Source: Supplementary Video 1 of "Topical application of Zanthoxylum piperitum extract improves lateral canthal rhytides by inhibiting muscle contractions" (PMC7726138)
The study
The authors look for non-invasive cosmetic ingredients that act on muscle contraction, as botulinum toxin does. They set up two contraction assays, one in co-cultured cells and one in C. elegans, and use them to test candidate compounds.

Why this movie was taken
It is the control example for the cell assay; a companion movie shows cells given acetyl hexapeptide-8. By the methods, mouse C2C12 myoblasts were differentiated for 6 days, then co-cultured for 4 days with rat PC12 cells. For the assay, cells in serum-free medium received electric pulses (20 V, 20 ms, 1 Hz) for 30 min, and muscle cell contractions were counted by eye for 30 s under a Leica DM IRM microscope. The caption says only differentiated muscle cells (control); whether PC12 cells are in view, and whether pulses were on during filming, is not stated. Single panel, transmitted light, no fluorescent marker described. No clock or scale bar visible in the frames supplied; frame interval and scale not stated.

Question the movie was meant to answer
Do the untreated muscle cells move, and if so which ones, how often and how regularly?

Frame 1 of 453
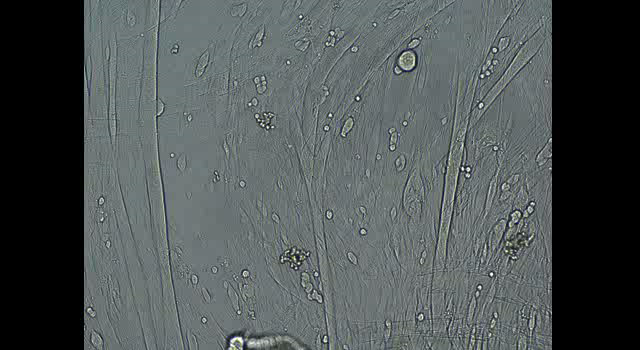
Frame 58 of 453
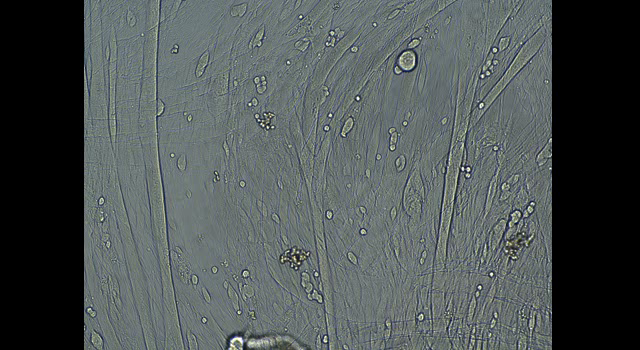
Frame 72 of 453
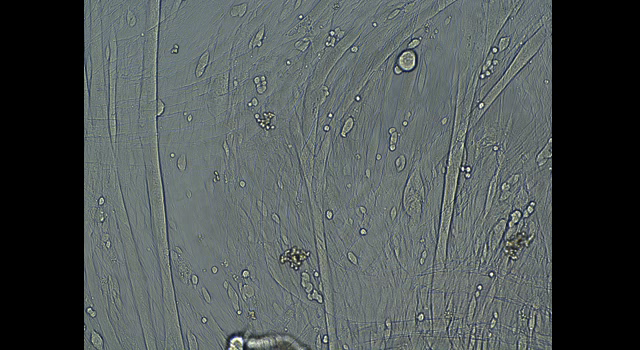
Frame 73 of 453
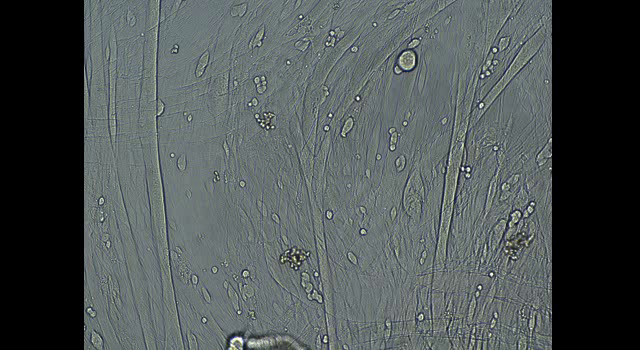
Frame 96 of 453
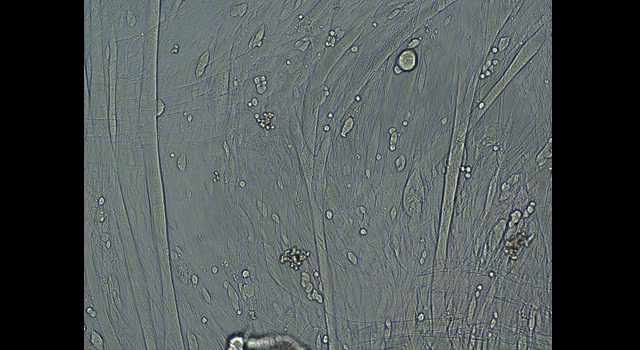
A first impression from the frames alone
Widely separated myotubes twitch within a frame of each other while the cells between them stay nearly still. Three large myotubes peak together on nearly every beat, although the flat layer between them hardly moves, so dragging through the layer is a weak explanation. A common pulse is the simplest cause. Alternatives are electrical coupling through thin, mechanically quiet cells or myotube branches, or contact outside the field. If pulses drive this group, it gives an internal clock: at the stated 1 Hz the movie would last about 87 s. If pulses were off, the flat layer could be an electrical bridge that does not itself contract. The synchrony is tracked, but its cause is unknown.

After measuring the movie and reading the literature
Three distant muscle cells share one irregular rhythm
In one culture dish, three muscle cells set far apart twitched together on 85 of 87 beats of an uneven rhythm, while a neighbouring fibre kept its own slower beat, which speaks against one regular electric pulse driving them; what links the three was not tested.

The tests that would settle the cause, switching off the pulses, blocking gap junctions and recording voltage or calcium, cannot be run on a movie. What follows is firm on the rhythm and inferred on the link.

Seen: three separated structures, the left myotube, the central myotube with its forked stem, and the right myotube, twitch together. Of 87 left-hand beats, 85 have a partner within one frame in both the centre and the right, against about 38% for time-shifted trains. Eleven objects in the layer between them move at most 0.023 pixel per beat, while five controls on or beside fibres move 0.15-0.54 pixel. Eight of the eleven still move detectably, so the layer is nearly still rather than still. Centre and right share a moving zone at the bottom of the field; only the left-to-centre gap looks unbridged.

The first reader thought a common pulse the simplest cause. The timing speaks against a regular one. Intervals range from 3.2 to 7.2 frames, and this unevenness is copied between myotubes (interval correlation 0.975-0.999). No period of 2-14 frames fits better than free-running trains. In the same field a diagonal fibre overlapping the right myotube beats every 10 frames, coinciding with the left myotube only at chance, 19 of 87 beats. A cell clump shows a third frequency. In the treated movie two bands beat separately. Published C2C12 cells given 1 Hz pulses follow them. So pulses were off, or were not setting these beats, and the 87-second clock should be dropped.

Inferred: the three are one connected, self-beating group. One branched cell, fused cells and coupled cells cannot be told apart. Against a simple single unit, beat size agrees well between centre and right (0.93) but only moderately with the left (0.49). The group was not found in the one other cell movie. The diagonal fibre's intervals covary weakly with the group's local period (0.29), so a small shared timing error remains possible. A clock with missed beats was not simulated, and the frame rate is unknown. Sub-frame leads are too near imaging limits to locate a pacemaker.

The source paper plots only percent inhibition in the figures that show this assay, and the passages read do not describe synchrony. Nearest in print, nerve-free primary myotubes synchronise across a chip and are argued to be interconnected. What is left is one case: a synchronous group of three beside an independent fibre in a C2C12-based assay.

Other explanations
1. Regular 1 Hz pulse driving the group beat for beat: about 5%. For: pulses in Methods, sub-frame synchrony. Against: unequal intervals and separate rhythms of D and of two bands in movie 2. The 87 beats are confirmed; the 87 s clock does not follow.
2. Irregular stimulus or irregular frame timing: about 4%. For: weak covariation with D (0.29). Against: it would have to spare D's own rhythm.
3. Mechanical pulling: about 8% for L. For: 8 of 11 gap objects move detectably. Against: their motion is over six times smaller than the weakest control beside a fibre and about twenty times smaller than fibre edges. For C-R it is not excluded, because of the moving zone between them.
4. One branched cell joined outside the field: contained in the best explanation; this movie cannot tell it from coupled cells.
5. PC12 cells as common drive: about 6%. For: co-culture in Methods. Against: it would have to skip D; neurites and PC12 cells not identified.
6. Diffusible signal: about 3%; sub-frame synchrony argues against, not tested.
7. Codec artefact: about 1%; wrong period, and D in the same frames is not synchronous.
Other or unknown: about 3%.

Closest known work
Nearest: PMC6190753 (opened). Nerve-free primary mouse myotubes come to spike at one common frequency across a chip, at 0.6-1.1 m/s. Same: synchrony across a culture without nerves. Differs: electrical recording, primary cells, nearly whole culture synchronised. Left as new: a C2C12-based assay culture, seen by motion, with one synchronous group beside an independent fibre.
PMC5095645 (opened): rat primary myotubes fire in apparent synchrony over 0.8 x 0.8 mm, argued to be electrically interconnected by unfinished fusion or branching. Same mechanism as inferred here; different cells and readout.
PMC3534077 (opened): C2C12 myotubes follow 1 Hz pulses; a few beat without stimulation. Here they follow no fixed clock.
PMC7712960 (opened): stem-cell myofibres synchronous with stimulation, not self-paced.
PMC1513252, PMC5457768 (not opened; abstract openings in searches): connexin 43 and gap junctions in myoblasts.

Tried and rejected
Whole-frame differences: dominated by 12-frame keyframes. A 1 Hz clock suggested by periods near 9.9 frames in both movies: rejected, frequency drifts between thirds and intervals vary 6-7.5%. Conduction or pacemaker site from sub-frame lags: top-first in L, C and R with different slopes, near zero in one treated band; neither conduction nor readout delay established. One far-left strip and one R segment gave inverted or mixed signals and were set aside. Not run: beat scoring of the clump, shifted null for the treated pair, clock with missed beats, amplitude along L. No rate in Hz is claimed because the frame rate is unknown.

